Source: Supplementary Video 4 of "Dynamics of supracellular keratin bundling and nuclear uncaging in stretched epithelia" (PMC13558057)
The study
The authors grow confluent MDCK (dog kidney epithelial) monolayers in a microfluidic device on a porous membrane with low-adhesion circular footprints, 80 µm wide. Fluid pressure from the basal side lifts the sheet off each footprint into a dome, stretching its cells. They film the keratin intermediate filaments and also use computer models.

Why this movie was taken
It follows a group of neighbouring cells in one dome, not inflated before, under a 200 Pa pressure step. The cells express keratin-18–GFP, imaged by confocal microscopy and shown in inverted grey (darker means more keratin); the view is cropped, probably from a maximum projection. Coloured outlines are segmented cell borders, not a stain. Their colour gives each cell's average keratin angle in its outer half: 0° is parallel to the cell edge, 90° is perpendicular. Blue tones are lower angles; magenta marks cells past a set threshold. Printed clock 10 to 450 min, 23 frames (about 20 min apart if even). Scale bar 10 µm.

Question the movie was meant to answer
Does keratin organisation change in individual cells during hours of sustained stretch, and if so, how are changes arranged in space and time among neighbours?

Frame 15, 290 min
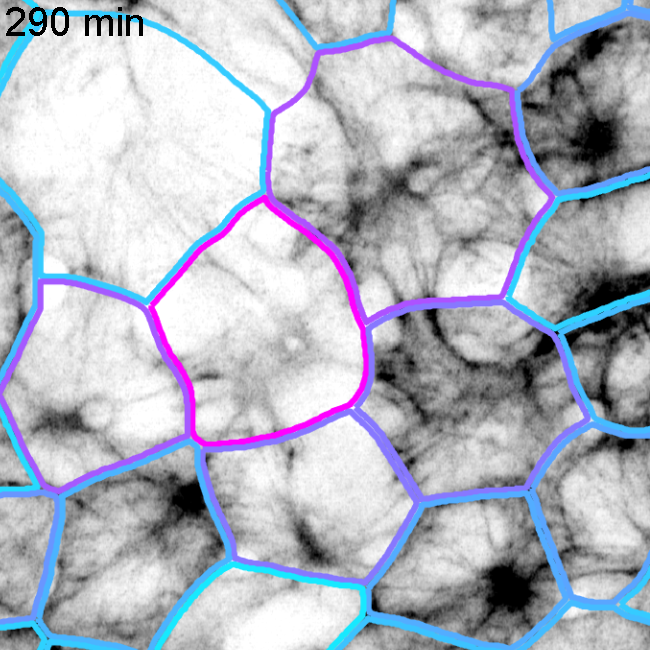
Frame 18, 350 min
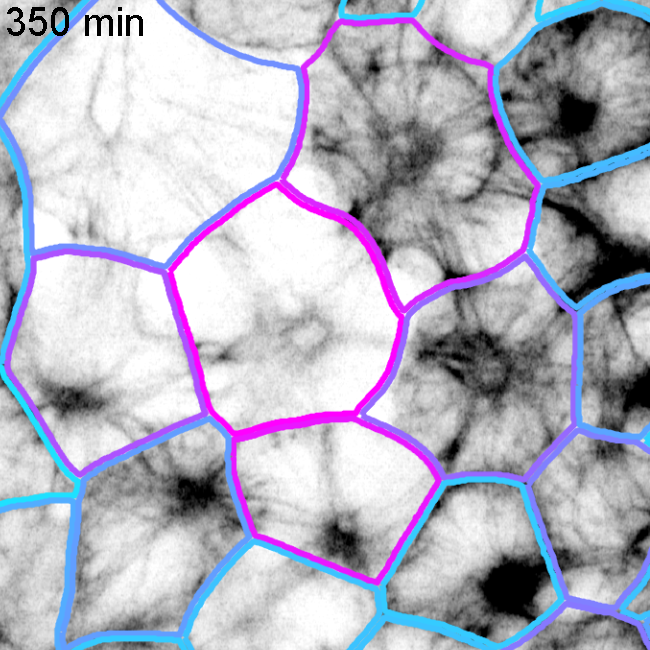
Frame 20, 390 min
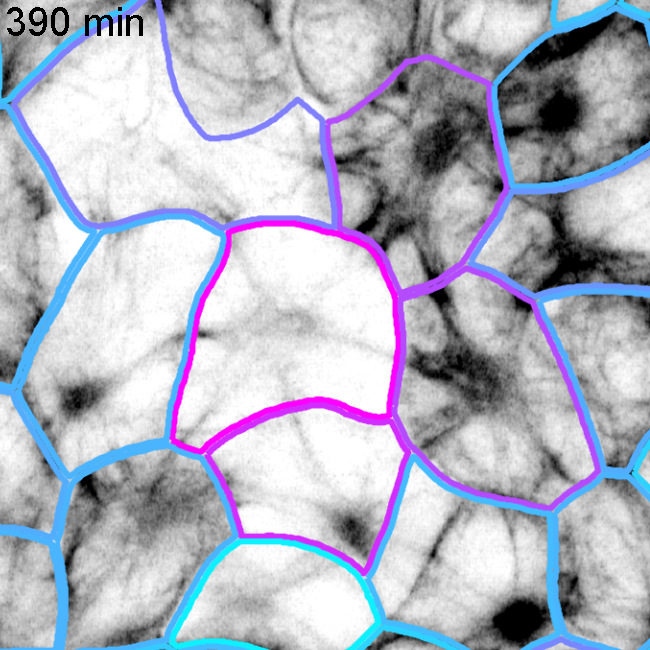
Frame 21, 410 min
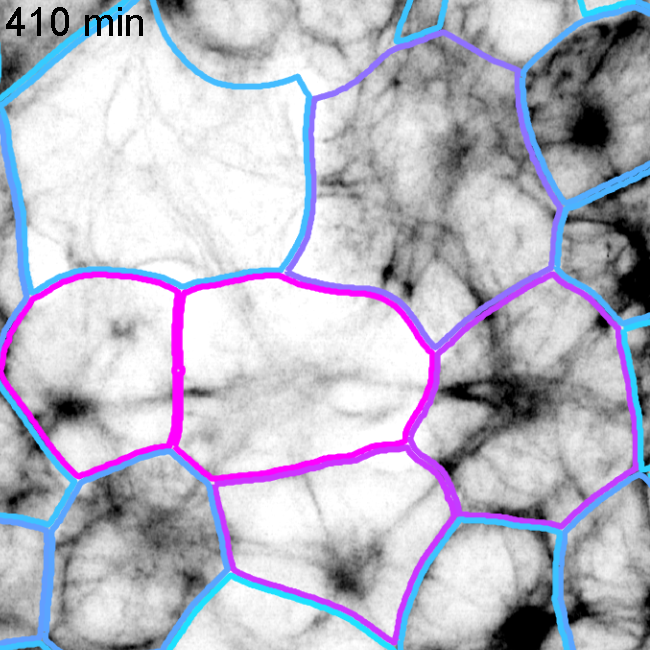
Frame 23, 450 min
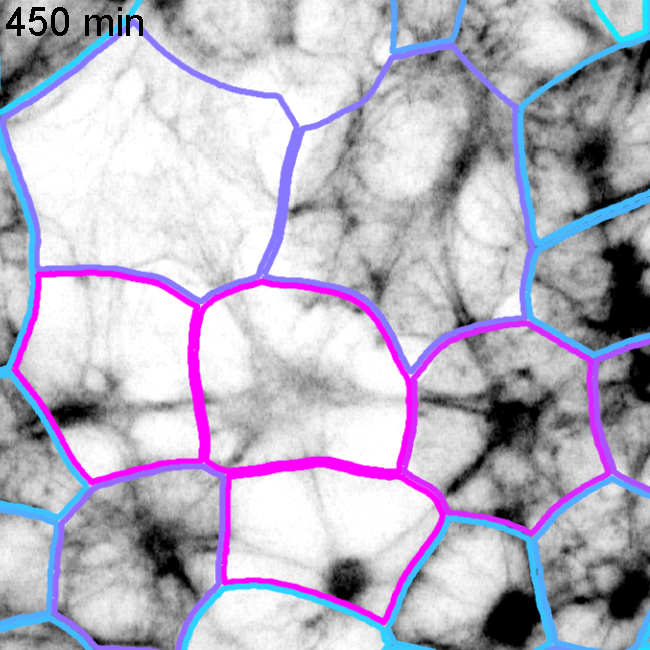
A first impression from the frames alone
Keratin bundles line up across two borders to make a three-cell cable. Seen: a strand from the left-of-centre focus reaches the shared border, strands continue through the large central cell, and thick spokes of the middle-right star reach the facing border. The line persists at 430 and 450 min although the large central cell shortens along it. Precursors are visible at 370-390 min as a strand entering the large central cell at the left border. Known: desmosomes join keratin networks of neighbouring cells. Inference: loaded spokes may find or recruit counterparts next door, giving a supracellular load path that selects which cells become radial together. Overlapping cells could mimic it.

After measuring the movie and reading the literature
Keratin bundles of neighbouring stretched cells meet at borders
In one stretched sheet of kidney cells, keratin bundles in three neighbouring cells come to lie end to end across their two shared borders, as the source paper already describes for stretched domes in general.

First, what could not be tested: no z-stack, desmosome stain, laser cut or second dome is available. And one test came out against the reader's idea: matching across a border did not predict which neighbour bundled next (5 crossings, mean -0.02, against 0.20 in 62 non-crossings).

When an epithelial sheet is held stretched for hours, each cell's keratin gathers into a star, with a central knot and spokes to its borders. The reader noticed the spokes of three neighbours forming one line at 410-450 min, and suggested that such cables select which cells become radial together.

The line is there. On either side of the two borders, 5 of 6 border-frames match better than shifted profiles, with main strands 1-8 px (under 0.8 µm) apart. The sixth is p 0.07. Farther out, at 2-3 µm, only 2 of 6 pass, so the meeting at the border is firm while a straight continuous cable is seen by eye more than measured. Video 1 shows the same strands meeting under thinner outlines, but it is the same cells. The left match there holds to 470 min and then becomes unsteady.

The line is not special in its field. Frames 1-3 show no matching (8 of 78 border-frames); in frames 21-23, 15/30, 13/31 and 12/30 borders match. Most do not. In frames 21 and 23 the matching exceeds what shared centring gives, even with the cable removed; frame 22 does so only with it, and frame 20 does not.

The order of events also speaks against selection. The central cell was fully magenta at 210 min, 200 min before the line; the outer two crossed at 370 and about 430 min. The line forms about when the outer cells bundle, and could be its result. Joining by desmosomes is plausible but unstained; load is unmeasured.

The source paper states the finding: each bundle is mirrored by one in the neighbouring cell, giving a supracellular percolated network. Supplementary Fig. 1b draws it, and Fig. 4, made from this movie, shows bundling spreading to neighbours (legend and text; image not available). A desmosome-linked keratin network that protects stretched MDCK sheets was also shown in PMC11525174.

What is left is a small measurement in one dome: bundle ends match in particular places at a minority of borders, late in the stretch. The finding is ordinary and already reported, so it scores low.

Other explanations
1. Overlapping cells or a misplaced outline, so one cell's bundle crosses a wrongly drawn border (about 15%). For: probable projection; only 2 of 6 cable border-frames match at 2-3 µm. Against: separate hubs in each cell; main peaks still near each other in 4 of 6 at that distance, and spokes converge on hubs so straight matching should fade. Not excluded without z.
2. Shared geometry without recruitment: each cell bundles to its junction and ends meet (about 50% as a sufficient cause; compatible with the main explanation). For: the paper's single-cell model makes such bundles with no neighbour (a check and text). Against simple mid-junction centring: reversing one side, which keeps centring, lowers matching in frames 21, 22 and 23 (p 0.002, 0.034, 0.001), but not in frame 20 (p 0.29), and frame 22 fails without the cable (p 0.075). Shared mobile desmosomes could explain the rest.
3. Spokes recruit partners and so select which cells bundle together (about 5%). For: bundling spreads to neighbours in the paper. Against: timing, and 5 crossing events with lower prior matching than 62 non-crossings.
4. Optical blur across the border (<3%): sampled strips are about 2 µm apart or more.
5. Chance alignment of this one line (<5%): 5 of 6 border-frames pass, over three frames that are not independent.

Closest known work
PMC13558057 (source, opened): same cells, same mirrored bundles. Left over: only my matching measure and its negative test of selection, both in one dome.
PMC11525174, Rupture strength of living cell monolayers (opened): the nearest other paper. Stretched MDCK K18-GFP sheets have a supracellular keratin network linked by desmosomes that becomes stretched along the strain; disrupting keratin or desmoplakin weakens the sheet. Same load-network idea, with perturbations; differs in faster uniaxial stretch and does not follow one cable forming.
PMC7010626 (keratin-desmosome scaffold; search opening only, not opened): keratin filaments form at new desmosomes, unstretched.
PMC8932528 (plectin and radial spokes; search opening only, not opened).
The source cites earlier keratin cables in stretched MDCK and embryos (refs 19, 29, 30); not opened.

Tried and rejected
Selection test: prior matching did not predict which neighbour bundles next (5 vs 62, -0.02 vs 0.20, p 0.92).
Wider strips: only 2 of 6 cable border-frames pass.
Single-frame tests: frame 20 is not above its reversed null; frame 22 fails without the cable (p 0.075).
Pooled 673 border-frame averages (0.035 early to 0.212 late) are repeated measures and are not relied on.
Video 1: a first outline segmentation failed; a looser one found only 1-6 cells per frame. Left border there: 0.50, 0.67, 0.70, 0.44 at 410-470 min (all pass), then 0.17 and 0.23 at 490 and 510 (fail), 0.48 at 530 and 0.32 at 550 (p 0.052); the right border was almost never recovered. Group averages there: 0.313 +/- 0.067 (12) for frames 17-23, falling to 0.160 +/- 0.042 (44) afterwards.
Display clipping (about 10% near white, 2% near black): strand intensity was not interpreted. Drift: profiles are relative to borders in each frame, so no correction was needed.

